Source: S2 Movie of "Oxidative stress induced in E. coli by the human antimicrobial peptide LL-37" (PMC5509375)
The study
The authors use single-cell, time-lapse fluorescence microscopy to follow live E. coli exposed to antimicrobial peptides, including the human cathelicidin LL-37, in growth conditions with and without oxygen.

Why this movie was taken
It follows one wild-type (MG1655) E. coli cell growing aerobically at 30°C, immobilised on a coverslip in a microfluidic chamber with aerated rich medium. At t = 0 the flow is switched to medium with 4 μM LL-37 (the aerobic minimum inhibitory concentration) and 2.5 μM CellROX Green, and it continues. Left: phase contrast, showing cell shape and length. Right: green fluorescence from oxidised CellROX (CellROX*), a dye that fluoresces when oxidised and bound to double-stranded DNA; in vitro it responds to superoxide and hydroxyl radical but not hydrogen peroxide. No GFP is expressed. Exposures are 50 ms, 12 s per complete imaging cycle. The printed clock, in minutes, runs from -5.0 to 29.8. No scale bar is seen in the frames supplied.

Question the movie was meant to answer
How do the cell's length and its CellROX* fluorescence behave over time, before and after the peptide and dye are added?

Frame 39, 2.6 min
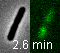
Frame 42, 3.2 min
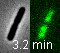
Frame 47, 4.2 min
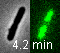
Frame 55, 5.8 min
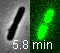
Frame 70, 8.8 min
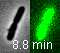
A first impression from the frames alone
Oxidised CellROX builds up for about ten minutes inside a cell that still retains its dense cytoplasm. Seen: CellROX* appears in the cell from about 1.4 to 1.7 min and climbs until about 11.2 min, while the body stays mostly phase-dark and near constant in length until about 9.5 min. Paling and fast shrinkage come only later. Inference: LL-37 triggers or reveals intracellular oxidation well before gross cytoplasmic membrane failure, perhaps by disturbing respiration from the periplasmic side. Dye entry through a damaged outer membrane, reporting normal oxidants, could give the same rise because no dye-only control is shown. Display saturation hides the true course.

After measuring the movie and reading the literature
Oxidation signal builds before peptide-hit bacterium becomes leaky
A bacterium exposed to a human defence peptide gains a dye signal of oxidation for about ten minutes before it pales and shrinks, which is exactly what the source paper reports and plots for this same cell.

What is not tested comes first. The cell in this movie carries no membrane-integrity dye, so its closed cytoplasmic membrane is inferred. No movie of a peptide-free or oxygen-free control is supplied, and the paper offers no test with only the outer membrane opened.

The observation itself is real, in one cell of one. Before the switch the green signal is steady. The whole field then brightens as dye arrives, and a rise specific to the cell follows at about 1.6 min; looser thresholds give 0.8-1.4 min. The signal forms two lobes with a dimmer middle, as expected for a dye bound to nucleoids. After about 3 min display clipping hides its true course, reaching 93% of cell pixels at 10.6 min. The authors' own trace of this cell shows the rise continuing to about 11 min. Length holds to 11-12 min by my measure, and paling is detectable from 12.2 min. Both are later than the first reader's 9.5 min. Two things weaken the phrase 'retains its dense cytoplasm': the body is clipped to black, and one flank bulges by 3.8 min.

The order repeats in the only other CellROX movie, again one cell of one. There the signal rises from 10.5 min, while Sytox Orange remains at its starting level until 20.8 min. In S1 Movie, without CellROX, paling follows Sytox entry. Small ion leaks are not excluded.

The paper reports the same sequence for this same cell and supplies most controls the first reader asked for. Mean maxima fall from 27 with LL-37 (58 cells) to 2 without it (23), and to 4-10 with cyanide, an uncoupler or no oxygen. Deleting cytochrome bd lowers the signal; deleting cytochrome bo3 does not. I did not re-measure these. Cyanide and the uncoupler also alter membrane potential and peptide action, so they are imperfect tests. Fermenting cells at 16 uM, all of which are permeabilised yet weakly bright, are a better one. The text says a third of 39 cells dim well after membrane opening, but I count about 7 of 39 in the histogram, whose axis wording gives the opposite sign. The signal's peak is therefore only a usual marker of membrane opening.

The best explanation remains the authors': once in the periplasm, LL-37 provokes oxidation that depends on oxygen or respiration, before Sytox-sized leakage. Superoxide from cytochrome bd is tentative even for them. Faster dye entry is unlikely, as the dye is stated to cross both membranes, but it has not been fully removed. Nothing is left as new; this is the paper's headline result.

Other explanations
(1) Faster dye entry through a damaged outer membrane, reporting normal oxidants, 0.1. For: signal tracks peptide entry; outer-membrane-only test missing. Against: Methods state the dye readily permeates both membranes; permeabilised cells in 16 uM fermentation give a weak signal; cecropin A and indolicidin weak, 42-49 cells each; Triton-X no rise, by citation. Oxygen-poor cases alone cannot refute it, as they also have fewer normal oxidants. (2) CM already open to Sytox-sized dye at 1.5 min, 0.05. Against: S3 (1 of 1), S1 order, phase dark to 12.2 min. For: this cell carries no Sytox. (3) Pre-oxidised dye entering the cell: <0.05. The authors saw fluorescence from old dye without LL-37, so it is possible; the weak no-LL-37 control (23 cells) argues against it. (4) Dye-arrival background or focus change: explains the 0.2-1.2 min step only; <0.02 for the later lobed rise.

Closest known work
PMC5509375 (opened and read): same cell, same rise, same order, same explanation. Nothing is left as new. Its ref 20, Choi, Yang and Weisshaar 2015 PNAS on CM15: not found by search, not read; the source describes oxidative signals within seconds of contact with that peptide. PMC8880245 (opened by keyword only): same laboratory methods for a defensin, GFP and Sytox timing; passages read show no CellROX measurement. PMC6338858 (abstract only): LL-37 rigidifies the cytoplasm after it crosses the CM; a later event.

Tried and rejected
Repeated frames: none. Onset at 1.4 min as exact: rejected, 0.8-1.8 min by threshold and reference. Rise kinetics from the movie after 3 min: rejected, clipped. Phase darkness as proof of a closed membrane: rejected, clipped to zero, and S1 pales only after Sytox entry. My earlier statement that the S3 cell visibly sat in dye for ten minutes: weakened, as S3's green background changes only from 1.76 to about 1.9 from 2.5 min, so dye arrival there rests mainly on the protocol. S1 late lengths of 17-22 px are segmentation splits, not used.

